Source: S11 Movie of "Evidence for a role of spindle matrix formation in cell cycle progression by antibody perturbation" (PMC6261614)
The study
The authors film fluorescently tagged proteins in living syncytial Drosophila embryos, in which many nuclei share one cytoplasm, and inject antibodies or drugs to study the spindle matrix, a membrane-less protein assembly that surrounds the microtubule spindle. Nuclear cycles at these stages normally last about 10 min.

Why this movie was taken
It shows an embryo injected with mAb 6H11, a monoclonal antibody against the spindle matrix protein Chromator. The injection was made in interphase; the intact nuclear envelope keeps out proteins above about 40 kDa, such as antibodies. The embryo expresses Ran-Venus (green, the small GTPase Ran) and Tubulin-mCherry (red, polymerised and free tubulin). Confocal time-lapse, 63x objective. Three panels of the same field: left, both colours merged; middle, green; right, red. Each panel has a clock (h:min:s), running from 0 to 41 min, inferred from the frame count. No scale bar is visible. Uninjected and colchicine-injected embryos are in other movies.

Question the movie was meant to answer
Where are Ran and tubulin over time, and what do the nuclei do, after injection of the Chromator antibody?

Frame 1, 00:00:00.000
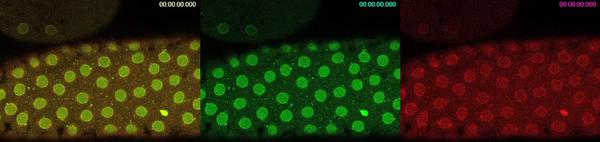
This is a syncytial Drosophila embryo, in which many nuclei share one cytoplasm beneath the cortex and normally divide nearly in step, about every 10 min. Ran, a small GTPase, is loaded with GTP by its chromatin-bound exchange factor RCC1. Ran-GTP drives nuclear transport in interphase and, in mitosis, releases spindle assembly factors near chromosomes. Tubulin dimers are largely kept out of interphase nuclei, then gather in the nuclear region as the envelope becomes permeable and build the spindle. Chromator belongs to the proposed spindle matrix and can bind free tubulin as well as microtubules (PMC4114980), so it may help to concentrate such proteins there. The antibody was injected in interphase, so an intact envelope should hold it in the cytoplasm until mitotic entry; the experiment then asks whether Ran and tubulin still gather and whether nuclei divide without normal Chromator function.

The nuclei are probably just entering mitosis: they are round, separate and evenly spaced, and Ran-Venus fills each one about 2.6 times above the cytoplasm with a brighter rim at the envelope, but their interiors are not tubulin-poor, unlike the interphase nuclei of an uninjected embryo. The permeability barrier may therefore already be failing, although spill-over of strong Ran-Venus signal into the tubulin channel could hide some exclusion and add to the tubulin rims. No spindles are visible. One shrunken, intensely Ran-bright body lies among the normal nuclei, probably a nucleus that was damaged before this division.

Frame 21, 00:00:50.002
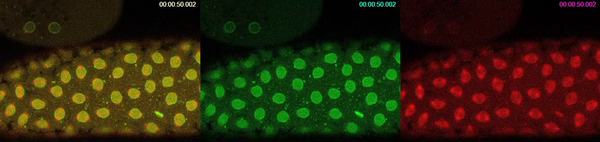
The nuclei are entering mitosis, and tubulin is gathering in the nuclear region despite the injected antibody. Tubulin-mCherry brightens first in nuclei at the tapered end and along both flanks, by about 15 to 30 s, then in the middle at about 40 s and in the nuclei farthest from the tapered end at 40 to 50 s. This graded order fits a fast mitotic wave; in other syncytial embryos such waves move in from near the poles (PMC3813724), and Cdk1 activity and mechanical signals have both been proposed to carry them.

The likely step is loss of the nuclear permeability barrier, letting tubulin in; the antibody could then enter too, though it is not visible here. Some early nuclei are now oval or lemon-shaped with tubulin brightest at one or both ends, probably where centrosomal microtubules are starting spindle assembly, but no clear bipolar spindle has formed. Ran-Venus stays concentrated in the nuclear region, barely lower than before, and keeps its rim, so increased permeability has not dispersed Ran. This fits Drosophila's semi-closed mitosis, in which envelope membranes persist around the spindle. The shrunken Ran-bright body does not join in: it narrows to a sliver without gathering a spindle, so it is probably a damaged nucleus leaving the plane or collapsing.

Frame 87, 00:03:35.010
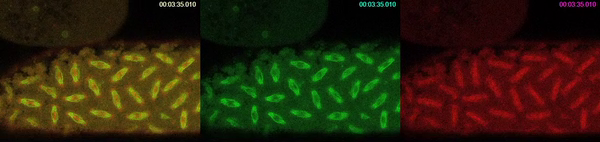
The nuclei have built bipolar spindles and are now very probably in anaphase, so the injected antibody has not yet stopped spindle assembly or elongation here. Between about 1:20 and 2:40 the tubulin-rich regions sharpen into compact, pointed spindles that lengthen little, consistent with prometaphase and metaphase. From about 3:10 they stretch nearly together into long, narrow bars. In other work, this kind of elongation comes from motors such as kinesin-5 sliding interpolar microtubules apart. Chromosomes are unlabelled and no daughter nuclei are visible, so segregation is inferred.

Tubulin-mCherry fades as the spindles lengthen, probably through kinetochore-microtubule shortening, though focus drift or bleaching may contribute. Ran-Venus stays in the spindle region: fairly diffuse in the compact spindles, then at 3:35 strong along their edges, with darker patches inside. It probably marks the persisting spindle envelope and membranes starting to rebuild nuclei. Antibody entry is still unseen, so its action may be incomplete or felt later.

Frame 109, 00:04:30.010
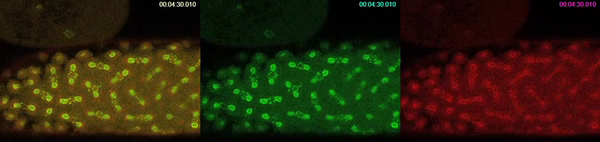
The nuclei are completing this division, now in telophase: each spindle has given rise to a pair of small daughter nuclei, supporting the earlier inference of anaphase. From about 3:50 to 4:10, Ran-Venus concentrates at the two ends of each spindle and resolves into compact rings, consistent with new envelopes closing around separated chromosomes, where RCC1 would bind Ran. Between the daughters, the persisting spindle envelope narrows and then breaks into bead-like remnants, clearest by 4:30.

Tubulin-mCherry bars fade as interpolar microtubules probably disassemble, though many midzones still link daughters. Near the tapered end of the embryo, tubulin already surrounds individual daughters as rings with darker centres, suggesting perinuclear microtubules and perhaps renewed exclusion from nuclei. Exit from mitosis is therefore slightly graded across the syncytium.

The antibody has not blocked this division. If it entered during mitosis, re-formed envelopes could trap some inside, so the next cycle may be the stronger test.

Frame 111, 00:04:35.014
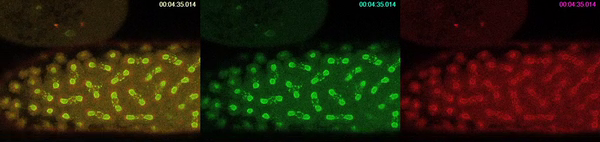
The daughter nuclei across the field are now at a similar late-telophase stage, each with a re-formed Ran-rich rim. Pairs in the middle of the embryo, blurred 5 s ago, now appear as compact Ran-Venus ovals, several with brighter rims, while nuclei at the embryo's edge blur. That opposite change points to a focal shift on a curved surface, so the sudden brightening should not be read as a burst of Ran import.

Between sisters, the Ran-positive strands of spindle envelope are now mostly separate beads, as expected if the leftover membrane is breaking up after the new nuclei seal. Tubulin-mCherry now outlines individual daughters in the middle too, though midzone bars still join many pairs, so microtubules are probably shifting from the midzone to perinuclear arrays. The graded mitotic exit I inferred earlier may therefore have been partly a focus effect. Nuclear division still shows no visible block after antibody injection.

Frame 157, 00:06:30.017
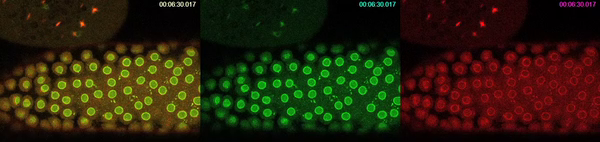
The daughter nuclei have re-formed and are growing, so one full nuclear division has been completed after the antibody injection. Between 4:35 and about 5:30 they change from small ovals into round nuclei, then enlarge more slowly. Ran-Venus fills them to about 2.7 times the cytoplasmic level inside a sharp rim, as expected if sealed envelopes with working pores are importing protein and adding membrane. The Ran-positive beads between sisters scatter and thin out but have not all gone, so spindle-envelope remnants outlast the division.

The Tubulin-mCherry midzone bars disappear by about 5:30, leaving a ring around each nucleus, probably perinuclear microtubules, though the ring lies exactly on the Ran rim and may partly be spill-over of Ran-Venus signal. Nuclear interiors are still not clearly tubulin-poor, whereas in an uninjected embryo they fall below the cytoplasm within about a minute of re-forming; the same spill-over could hide exclusion here. Toward the tapered end, dark gaps widen between nuclei, each with its own halo of cytoplasm, probably cortical buds rising as interphase asters organise the surface.

Any antibody that entered during mitosis could now be trapped inside these nuclei; the next mitotic entry will test that.

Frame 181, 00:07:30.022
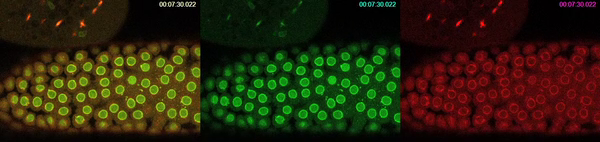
The nuclei remain in interphase, still growing slowly, with no sign yet of a second mitotic entry. Ran-Venus stays concentrated inside sharp, round rims, so the envelopes appear intact and importing, and Tubulin-mCherry remains in perinuclear rings without gathering inside nuclei. Any antibody trapped at the last mitosis has therefore not visibly disturbed envelopes or Ran retention. The Ran-positive beads between nuclei become sparser, probably as leftover spindle-envelope membrane disperses or is absorbed.

Nuclei in the middle of the embryo drift together toward the tapered end by about half a nuclear diameter, while the neighbouring embryo's edge stays in place. Near that end, the dark gaps partly close as nuclei crowd together. This suggests bulk flow of cytoplasm, known after syncytial mitoses, though a slight roll of the embryo is possible.

Two neighbouring nuclei lose their dark-centred look and become evenly Ran-bright. Their Ran level relative to the cytoplasm rises by about a third within the minute. A focal plane grazing the envelopes would not readily do that, so these two are probably beginning to differ from the rest.

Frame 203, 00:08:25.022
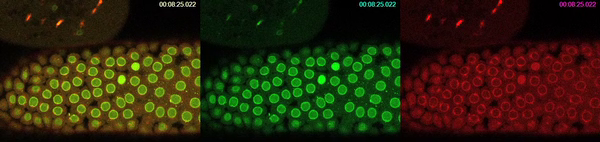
Two neighbouring nuclei in the middle of the embryo have left the common interphase state. They are the pair that looked evenly Ran-bright at 7:30. Ran-Venus continues to climb in both, from about 3.4 to 5 times the cytoplasm, until it far exceeds their neighbours, hides the rim and begins to saturate. Ran accumulation this strong needs binding inside the nucleus or compaction of its contents, since a shift of focus would not raise the signal so steadily.

The tubulin channel brightens inside both as well. Tubulin could be entering through abnormally permeable envelopes, but the small Ran-rich beads in the cytoplasm carry a tubulin-channel signal in about the same proportion, so spill-over of the very bright Ran-Venus may explain it and permeability cannot be judged. Neither nucleus has a visible spindle; both stay compact and round while neighbours grow slightly. They are probably damaged nuclei, as the Ran-bright body seen before the division probably was; early mitotic entry is less likely. A link to the antibody is unproven.

All other clearly focused nuclei keep Ran-rich rims and perinuclear tubulin, and continue drifting toward the tapered end, by most of a nuclear diameter.

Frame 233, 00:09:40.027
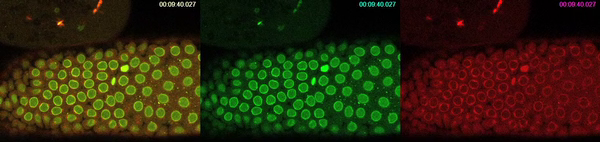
The two abnormal nuclei are now shrinking and deforming, rather than building spindles, which makes early mitosis less likely and damage or collapse more likely. From about 8:50 one narrows from a round body to a small, thin oval, and by 9:15 the other has become elongated and irregular. Ran-Venus remains intense in both, so it is probably held by binding or compacted as volume is lost. The tubulin-channel signal follows the same outline evenly, without poles or fibres, and may be spill-over from the very bright Ran. In other work, damaged syncytial nuclei drop from the cortex; sinking could contribute to the shrinking profiles, but this single plane cannot show it.

The other nuclei remain round and in interphase, with tubulin still perinuclear. Their Ran enrichment over the cytoplasm slips from about 2.7 to 2.4, so Ran is not building up further; dilution as nuclei grow is the likeliest reason. Many away from the tapered end look more evenly filled and less sharply rimmed, probably through a shift in sectioning depth. Nuclei drift most of another diameter toward the tapered end, crowding together there as the gaps close. The next mitosis is not yet overdue.

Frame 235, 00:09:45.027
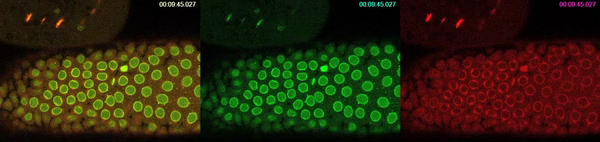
The nuclei remain in interphase, and this 5 s step shows no new stage of the cycle. Nuclei along the flanks and at the tapered end blur and lose their Ran-rich rims together, while those farther in keep theirs. On a curved embryo that pattern points to a shift of the focal plane, probably toward the surface, rather than envelope breakdown. The neighbouring embryo supports this, because a different set of its tubulin-rich, spindle-like bodies appears at once. Tubulin-mCherry still rings the focused nuclei without gathering inside them, so the permeability barrier that opened at the last mitotic entry shows no sign of opening again.

The two abnormal nuclei remain very Ran-rich. The smaller is now a thinner sliver, and the larger stays compact and angular, with no spindle. The sliver's thinning continues the earlier trend, but the focal shift could account for this latest step, so neither further collapse nor sinking can be claimed from it.

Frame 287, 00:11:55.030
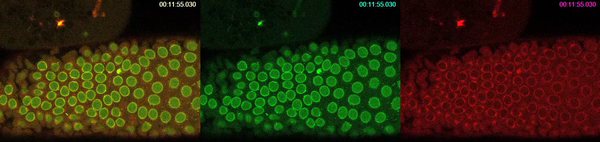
The nuclei stay in interphase, while the two abnormal ones leave the imaged plane. The sliver disappears by about 10:10. The larger one shrinks steadily to a small Ran-bright spot by 11:55 and never forms poles or a spindle. Its neighbours in the same area stay in focus, which favours sinking out of the cortex, collapse, or both. In other work, syncytial embryos discard damaged nuclei by sinking, but one plane cannot separate these, and a link to the antibody remains unproven.

Elsewhere Ran-Venus remains concentrated inside intact rims, and nuclear interiors now fall slightly below the cytoplasm in tubulin, from about 1.05 to 0.9 times its level, so exclusion is becoming visible while a tubulin ring lies just outside the Ran rim. Small Ran-positive beads persist, some touching envelopes, so spindle-envelope remnants clear slowly. Drift toward the tapered end continues until about 11:10, then slows.

About 11 min have passed since mitotic entry without another. In a companion embryo injected with a control antibody, envelopes open again about 11 min after metaphase, which would be near 13 to 14 min here, so the next mitosis is not yet late.

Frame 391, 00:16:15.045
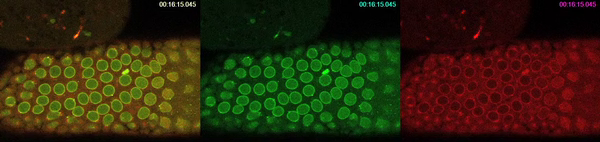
The syncytium has lost its synchrony: the nuclei farthest from the tapered end enter mitosis, while those nearer it stay sealed. From about 12:30 Tubulin-mCherry gathers in the farthest nuclei, and a wave of entry moves toward the tapered end over the next 2 min. It slows and stalls after crossing roughly the farthest quarter of the visible embryo, unlike the first wave, which crossed the field in well under a minute. The timing matches the next mitosis of a control-antibody embryo.

The affected nuclei reach about 1.7 times the cytoplasm in tubulin, less than at the first mitosis. Many become oval or lemon-shaped with tubulin brightest at one or both ends, as at the first mitotic entry. Ran-Venus loses its sharp rim but stays about twice the cytoplasm, so both proteins still gather once envelopes become permeable. No elongated spindles or daughters follow: from about 15:30 the farthest nuclei fade in both channels to a haze, through failed retention, sinking or tilt out of focus. Nuclei at the boundary gain only a little tubulin.

Elsewhere, nuclei look larger and more widely spaced late in the interval, with clearly tubulin-poor interiors. The shrunken abnormal nucleus reappears as a larger, intensely Ran-bright body, so it had partly left the plane rather than dissolved.

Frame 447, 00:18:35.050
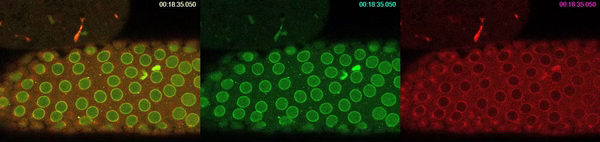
The late mitotic wave has aborted, and the nuclei still in view are sealed without having divided. Cytoplasm now flows away from the tapered end, quickly until about 17:50 and then more slowly, carrying most of the tubulin-filled nuclei out of the field while their tubulin is still above the cytoplasm but falling. Followed nuclei at the boundary of the wave regain sharp Ran-Venus rims as their tubulin drops from about 1.3 to 1.4 times the cytoplasm toward equality. They do not split, so they probably began to open and then resealed. By 18:35 most focused nuclei are round and clearly tubulin-poor, whereas the large ones near the far edge are still less so.

A second intensely Ran-bright body, crescent-shaped, emerges beside the known abnormal nucleus from about 16:40. It is probably the lost sliver re-entering the plane, so both damaged nuclei likely persisted below it.

The rest of the field has passed the time of that wave without opening. A block before envelope breakdown is therefore likely there, and antibody trapped at the last mitosis could cause it, but chromosomes are unlabelled, so interphase cannot be told from a stalled prophase.

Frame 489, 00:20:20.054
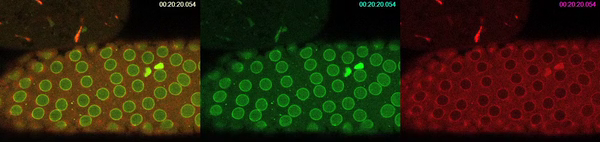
The nuclei stay sealed, with no step toward a further mitosis. Nearly every focused nucleus keeps a closed, Ran-rich rim and a tubulin-poor interior, at about 0.7 times the cytoplasm, so envelopes still separate the two compartments and the cytoplasm still holds the tubulin a spindle would need. A few larger nuclei near the far edge, beside the zone that began mitosis, are less tubulin-poor, as expected if they are still clearing tubulin after resealing. About 19 to 20 min have passed since mitotic entry. A control-antibody embryo spent about 11 min between metaphase and the next envelope opening, and about 20 min between openings a cycle later, so a block is likely though a long cycle is not excluded by time alone. In companion embryos given this antibody, chromosomes condense in nuclei that do not divide; here they are unlabelled, so the arrested stage is unknown.

The two abnormal nuclei persist, still intensely Ran-bright. The crescent fills out into a stubbier body, through reshaping or a slight depth change. The other lies against a normal-looking nucleus that keeps its rim and dark tubulin interior, so the defect is not visibly spreading. Slow drift continues, greater farther from the tapered end.

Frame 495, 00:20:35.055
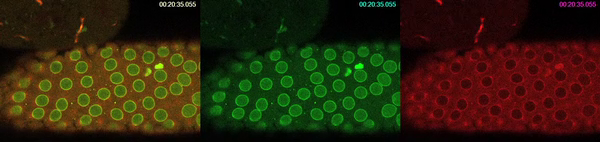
The nuclei remain sealed short of mitosis, and these 15 s bring no new step: focused nuclei keep closed, Ran-rich rims and tubulin-poor interiors. Nuclei at the tapered end and along the flanks blur and lose their rims by about 20:30, then partly recover, while the neighbouring embryo's spindle-like bodies change at the same moments. A brief focal shift, probably toward the surface, therefore explains this better than envelope breakdown.

The shift gives some depth information. Small tubulin-rich foci show beside several edge nuclei, probably centrosomal asters on their cortex-facing side, so the nuclei may still keep their microtubule-organising centres. The stubby abnormal nucleus dims and shrinks in profile, then partly returns, while normal nuclei beside it stay sharp. Its bulk probably lies deeper than theirs, which modestly supports partial sinking from the cortex. Its stubbier shape at 20:20 may likewise have been a depth effect.

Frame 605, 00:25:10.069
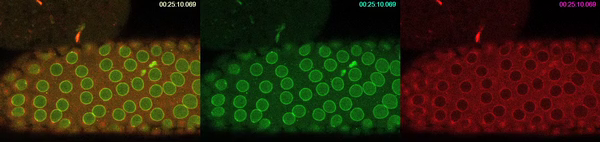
The nuclei remain sealed, with no step toward mitosis. Focused nuclei keep closed, Ran-Venus-rich rims and tubulin-poor interiors throughout, so the permeability barrier still works while no spindle forms. About 24 to 25 min have passed since mitotic entry, longer than either interval between divisions in a control-antibody embryo, about 13 and 20 min. Another embryo given this antibody likewise keeps undivided, sealed nuclei for more than 30 min. Arrest is therefore likely, and antibody trapped in these nuclei is the best available explanation, although its entry was not seen. Ran's nuclear enrichment has eased from about 1.8 to 1.7 times the cytoplasm as nuclei enlarge slightly.

Flow has turned slowly back toward the tapered end, moving nuclei farther from it by about a third of a diameter while those near it barely shift. Some nuclei are pressed together as a result, including a large pair, yet each keeps its own rim, so they touch without visibly fusing. Interphase asters normally help space syncytial nuclei; that spacing may be weakened here.

The two abnormal nuclei vary in size and brightness and look smaller by 25:10. Depth changes could explain this, so I would not claim further collapse.

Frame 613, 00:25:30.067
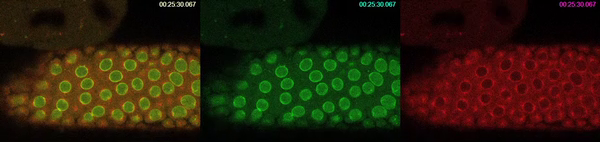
The nuclei remain sealed, and this 20 s step brings no new stage. Nuclei at the tapered end and along the flanks lose their Ran-Venus rims first and those farther in blur less, while the neighbouring embryo's bright bodies vanish at the same time. That pattern again fits a focal shift toward the surface, this time one that has not reversed by 25:30. Nuclei in the middle keep closed rims and tubulin-poor interiors, so their permeability barrier still holds, and their slightly fuller Ran signal probably comes from sectioning nearer the top of each envelope.

Both abnormal nuclei fade almost completely by 25:20 while normal nuclei beside them stay sharp. Their bulk therefore lies deeper, which strengthens the case that they have partly sunk from the cortex and makes their smaller look at 25:10 weak evidence of collapse. Tubulin-rich foci again appear beside edge nuclei, probably centrosomal asters on the cortex-facing side, so microtubule-organising centres seem to persist without building spindles.

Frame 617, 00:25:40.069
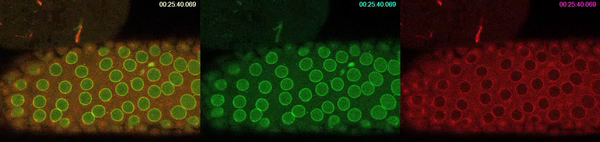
The nuclei remain sealed short of mitosis, and their envelopes have stayed intact. Within 10 s, nuclei at the tapered end and along the flanks regain closed, Ran-Venus-rich rims and tubulin-poor interiors, much too fast for envelopes to re-form and pump tubulin out. A bright tubulin-rich body reappears in the neighbouring embryo at the same time, so the focus has simply returned deeper. Nuclear profiles widen and their Ran-filled interiors look less bright against the rims, as expected for sections nearer the middle of each nucleus; this supports reading the fuller Ran signal at 25:30 as a sectioning effect.

The two abnormal nuclei return as small, intensely Ran-bright bodies, first one and then the other. They had therefore persisted below the plane, again fitting partial sinking. Tubulin foci now show mainly beside the outermost nuclei, still cut near their tops, which agrees with asters on the cortex-facing side. Touching nuclei near the tapered end keep a bright shared border, with no sign of fusion.

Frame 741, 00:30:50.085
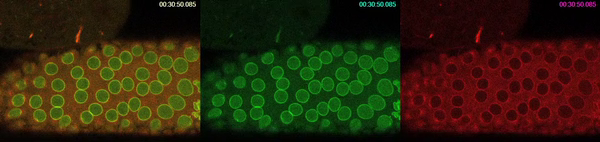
The nuclei remain sealed, now nearly 30 min after mitotic entry, well beyond the longest interval between divisions in a control-antibody embryo, about 20 min. Focused nuclei keep closed, Ran-Venus-rich rims and tubulin-poor interiors, so the permeability barrier persists without spindle assembly, strengthening the case for arrest.

Flow toward the tapered end carries distant nuclei about half a diameter but nearby ones less, pressing more nuclei into touching pairs and chains. Each keeps its own rim, so spacing weakens without visible fusion.

The two abnormal nuclei fade one after the other between about 27:20 and 29:10, and neither is clear by 30:50. Their neighbours and the neighbouring embryo's tubulin-rich body stay in view, so a focal shift alone is a poorer explanation; further sinking is likely, though they have reappeared before.

From about 27:20, the flow brings in lobed, intensely Ran-bright bodies at the edge farthest from the tapered end. They return from the region into which the partly mitotic nuclei were carried, so they may be remains of that aborted mitosis, as crumpled nuclei or clumped envelope membrane; none was followed through, so this is a guess.

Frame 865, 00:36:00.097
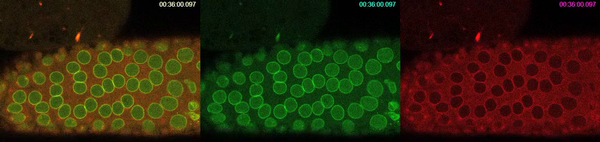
The nuclei are still sealed about 35 min after mitotic entry. Every well-focused nucleus keeps a closed, Ran-Venus-rich rim and a tubulin-poor interior, now about 0.6 times the cytoplasm. Plenty of tubulin remains in the cytoplasm, yet no spindle assembles, which fits a block before envelope breakdown. Antibody trapped at the last mitosis remains a plausible cause, not a proven one.

Flow toward the tapered end carries nuclei about a third of a diameter, mostly before 33:20, and then nearly stops. Nuclei nevertheless keep closing up afterwards: near the tapered end a touching pair grows into a chain of four, with some shared borders flattened. Flow alone therefore no longer explains the crowding; weakened aster spacing or slight nuclear swelling probably contributes. Separate rims show no fusion.

The two original abnormal nuclei do not return, supporting further sinking. The lobed Ran-rich bodies persist, joined by an elongated, rimmed one from about 34:20 whose interior is tubulin-poor. That one is probably a misshapen but sealed nucleus, and it too comes from the side where mitosis was begun and abandoned.

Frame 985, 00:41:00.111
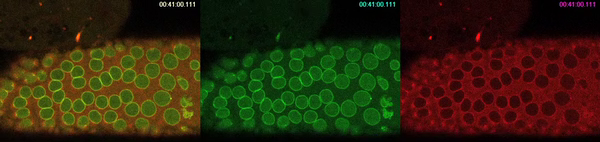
The nuclei end the movie still sealed, about 40 min after mitotic entry. Focused nuclei keep closed, Ran-Venus-rich rims and tubulin-poor interiors to the end, although Ran is now only about 1.55 times the cytoplasm. After injection, one division was completed with Ran and tubulin gathering at the spindles; then nuclei on one side began a second mitosis on time but did not visibly complete it, while most of the field never opened. Antibody trapped during the first division could explain the delayed block, and a control-antibody embryo that kept dividing supports this, though it carried other markers.

Slow flow toward the tapered end resumes, carrying distant nuclei farther than nearby ones. More touching chains form, with separate rims and no visible fusion.

The lobed Ran-rich bodies become more ragged and folded, and another appears from about 39:20. They lack a clear tubulin-poor interior, so collapsed nuclei or clumped envelope both remain possible. The elongated body, by contrast, has a tubulin-poor interior and a small rimmed knob, so it is probably a misshapen but sealed nucleus.

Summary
Nuclei in this syncytial embryo share one cytoplasm and divide nearly in step. Ran is concentrated in nuclei by transport and chromatin binding, while tubulin gains access to build spindles as the envelope becomes permeable. At 0:00 the nuclei were probably just entering mitosis, with Ran-rich rims and no clear tubulin exclusion. By 0:50 tubulin had gathered in the nuclear region in a fast wave from the tapered end. Bipolar spindles formed by about 2:40 and elongated from 3:10, and paired daughter nuclei appeared by 4:30. By 6:30 the daughters were round, with Ran inside sealed rims.

A second mitosis began but was not seen to finish. From about 12:30 to 15:10, nuclei farthest from the tapered end filled with tubulin, and many became lemon-shaped with bright poles; this wave stalled. They blurred or were carried out of view without visible division, and boundary nuclei resealed. All other nuclei stayed closed, roughly doubled in area and became clearly tubulin-poor, without spindles at 41:00, about 40 min after mitotic entry. Their Ran enrichment fell from about 2.7 to 1.55 times the cytoplasm. Cytoplasmic flow moved nuclei, and many came to touch without visible fusion.

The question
The movie answers this largely. Ran stays in the nuclear and spindle region through one division (0:50 to 4:30), then inside nuclei and at their rims. Tubulin gathers at the nuclei, forms spindles, then becomes perinuclear and finally excluded (25:10, 41:00). Most nuclei divide once, then stop before envelope breakdown. Where envelopes opened again (13:10 to 15:10), Ran and tubulin still gathered, tubulin less than before, so these nuclei show a failure to complete mitosis rather than to concentrate either protein; whether Chromator was blocked in them is unknown. Antibody kept out until the first opening, then trapped in daughters, would explain the delay, but its entry was never seen. Companion movies support a role for the antibody: an embryo given a control antibody divided again at about 13 and 33 min, while another given the Chromator antibody stayed undivided beyond 30 min. In companion Chromator-antibody embryos chromosomes condensed without division, so this may be a stalled prophase; here chromosomes are unlabelled.

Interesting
1. The second mitotic wave came from the side opposite the tapered end, on time by the control, and stalled after roughly the farthest quarter of the visible embryo. Uneven antibody spread could cause this, or a block to the spreading signal. The stall is clear, its cause uncertain. Labelled antibody, with Cyclin B or Cdk1 reporters, would separate them.

2. Nuclei form touching chains (36:00, 41:00), although tubulin foci suggest that asters persist. Growth, flow or weakened aster spacing could each contribute. Contact is clear, its cause uncertain. Centrosome and microtubule plus-end markers, with volumetric imaging, could separate them.

3. Compact, very Ran-rich bodies include a pair that changed from normal-looking nuclei after about 7:00. A similar body is already present at 0:00, so some damage may precede this division or come from injection. Lobed bodies later arrive from the side of the aborted wave (27:20) and may be its remains. Their tubulin-channel signal may be spill-over from Ran-Venus. Histone labelling, depth stacks and buffer injection would test identity, fate and antibody dependence.

